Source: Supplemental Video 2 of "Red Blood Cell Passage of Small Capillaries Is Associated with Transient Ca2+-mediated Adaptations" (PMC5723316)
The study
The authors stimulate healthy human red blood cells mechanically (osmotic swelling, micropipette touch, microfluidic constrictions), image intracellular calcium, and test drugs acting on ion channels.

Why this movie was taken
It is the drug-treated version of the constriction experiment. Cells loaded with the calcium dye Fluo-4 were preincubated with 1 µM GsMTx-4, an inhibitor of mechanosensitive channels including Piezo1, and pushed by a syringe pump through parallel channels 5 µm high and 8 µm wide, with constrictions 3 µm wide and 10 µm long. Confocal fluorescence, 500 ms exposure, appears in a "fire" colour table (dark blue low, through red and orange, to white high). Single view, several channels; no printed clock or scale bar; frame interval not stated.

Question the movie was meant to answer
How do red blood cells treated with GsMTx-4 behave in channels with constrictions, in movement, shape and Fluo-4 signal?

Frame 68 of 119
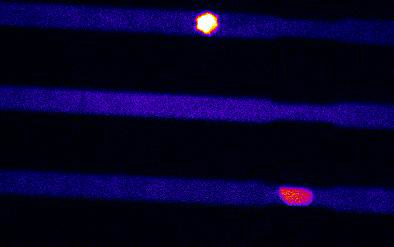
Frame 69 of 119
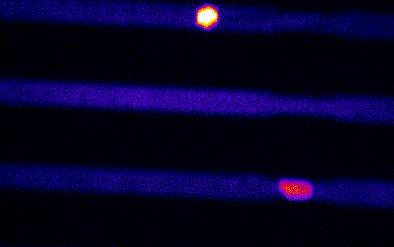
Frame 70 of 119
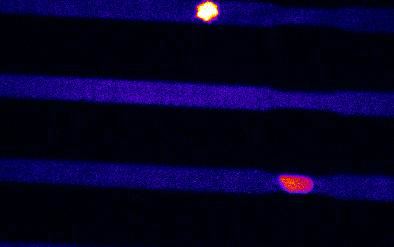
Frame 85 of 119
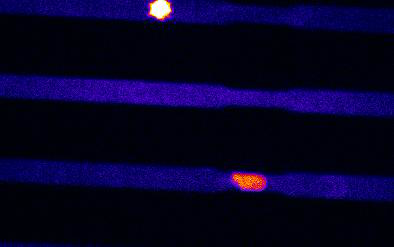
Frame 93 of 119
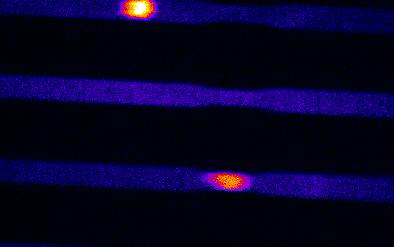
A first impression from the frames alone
The cell with the strongest Fluo-4 signal is compact, spiky and unsqueezed despite GsMTx-4. Seen: the cell is saturated and star-shaped with about six points. The points keep their orientation in every sharp frame, and neither the signal nor the shape visibly reverses. Established: high red cell calcium can open Gardos channels, and the loss of potassium and water shrinks and crenates the cell. ATP depletion, glass contact, high pH and outer-leaflet amphipaths also crenate cells. Inference: this cell probably has sustained high calcium that GsMTx-4 did not prevent, either because entry came before the block or because it used another pathway. The amphipathic peptide itself might also favour spikes. Either would complicate using GsMTx-4 as a clean Piezo1 test.

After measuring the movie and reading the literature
One very bright, knobbly cell, cause unknown
One stationary cell (1 of 3 clear cells) in the drug-treated chip glows past the display limit and has an angular outline, but it reaches both channel walls, its type and history are unknown, and bright, scalloped cells also appear in a sample of the same paper for which no drug is stated, so it says little about the drug.

First, what could not be tested: whether this is a red cell, whether its glow is calcium rather than dye, and whether the drug matters. There is no nuclear or transmitted-light image, no ratio dye, no vehicle count, and the cell is already bright when it enters the view. Everything below concerns one of three clear cells.

The reader saw a real object. From frame 57 a cell in the upper channel fills the top of the colour scale, while the first cell peaks at 85-100 and the wedged cell usually near 140. Its edge has several irregularly spaced corners that hold their angle. A point at the bottom is present in 11 of 11 sharp frames, against 1 of 10 frames of the first cell. However, four other corners match those of that smooth cell, and at the outer threshold the two outlines correlate at 0.60, falling to 0.05 or below inside. Part of the polygon may therefore be made by the channel walls. Relief is small: solidity 0.926 against 0.943.

'Unsqueezed' fails. The outline reaches both walls, the cell stays fixed relative to the trapped cell, and a constriction lies to its left in the same channel. 'Never reverses' is untestable in a saturated cell, and the visible outline is less well preserved by frames 98-116.

The simplest reading is a bright, abnormal red cell that was already so before filming. Figure 1Aa, for which no GsMTx-4 is stated, shows cells of varied brightness before stimulation, several bright ones scalloped (by eye). Healthy controls vary hugely in Fluo-4 signal, and healthy donors with more echinocytes have more resting calcium. Against this, calcium influx not through Piezo1 did not reproduce those changes. A residual white cell remains a serious rival, since the buffy coat was only aspirated. Crenation by the peptide is disfavoured by two smooth cells in the same drug, too few to exclude it.

The source paper prints this cell in Figure 3D, marks only the other one, and reports clogging that prevented analysis. It already allows routes not blocked by GsMTx-4. Video 1 has two smooth cells, too few to compare; Videos 3 and 4 cannot show spikes.

Seen: brightness, angular outline, position, immobility. Inferred: cell type, calcium, earlier origin. It is not evidence against GsMTx-4 as a Piezo1 test. Counting such cells in vehicle and drug, with a ratio dye and nuclear stain, would settle it.

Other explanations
1. Residual white cell (about 0.25). FOR: AM dyes load nucleated cells strongly and they lack haemoglobin (established knowledge; my search, a check, gave no support); buffy coat only aspirated; 7-8 um, much brighter than the other 2 cells. AGAINST: no crawling and corners stay. Untested: no nuclear image.
2. Ordinary calcium, high dye load, with an outline partly set by the walls (about 0.15). FOR: single-wavelength dye, saturated; four corners shared with the first cell, outer correlation 0.60. AGAINST: the bottom point in 11 of 11 frames and inner-contour correlation of 0.05 or below.
3. GsMTx-4 as a crenating amphipath (about 0.05). FOR: outer-leaflet amphipaths crenate cells (established). AGAINST: 2 of 3 clear cells in the same drug are smooth; scalloped cells in Fig 1Aa. Untested: no vehicle or inactive amphipath control.
4. Calcium entry begun in the chip by a GsMTx-4-resistant route (about 0.05). FOR: authors allow other pathways, including NMDA receptors. AGAINST: no rise recorded, though saturation would hide one.
5. Optical or scanner artefact (about 0.05). FOR: fixed orientation, saturation, some shared corner angles with the first cell. AGAINST: irregular spacing; the trapped cell shows only its two long-axis ends.

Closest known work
Nearest: PMC10813235 (opened): resting red cells of healthy donors with more echinocytes (2 of 3 donors) have more calcium; Yoda1 raises both; GsMTx4 abolishes stretch-induced changes. Same: calcium and echinocytes associated without stimulation. Left as new here: only that one bright, knobbly cell is seen in the presence of GsMTx-4 in a microchannel.
PMC10113305 (opened): Yoda1 gives calcium rise plus rapid echinocytosis in human red cells. Differs: agonist driven.
PMC5592231 (opened): 'huge variation' in Fluo-4 signal among healthy controls. Differs: no crenation focus in the passages read.
PMC3676817 (opened): review listing echinocytosis among indirect signs of abnormally high red cell calcium.
PMC3695909 (opened): red cells of similar shape differ in calcium response to LPA.
PMC4456639 (abstract only): Piezo1 links calcium entry to red cell volume.
No paper found, in search listings, reporting that GsMTx-4 crenates red cells.

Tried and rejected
Aperture or diffraction star: disfavoured by irregular corner spacing. Wall flattening as the whole explanation: tested against the first cell; explains up to four corners but not the bottom point, 11 of 11 against 1 of 10 frames. Free-floating cell: rejected. Signal rise in frames 51-57: rejected, motion blur during the pan. Rim intensity as an unsaturated substitute: fell from 130 to 70-90 between stage positions, discarded because it depends on centring, clipping and focus; it is neither evidence of stability nor of decline. Constriction cell's rise from 98 to 115 to 124: occurs in steps with stage moves, flat between, not used as calcium entry. Constriction-finding by channel width failed in some frames.

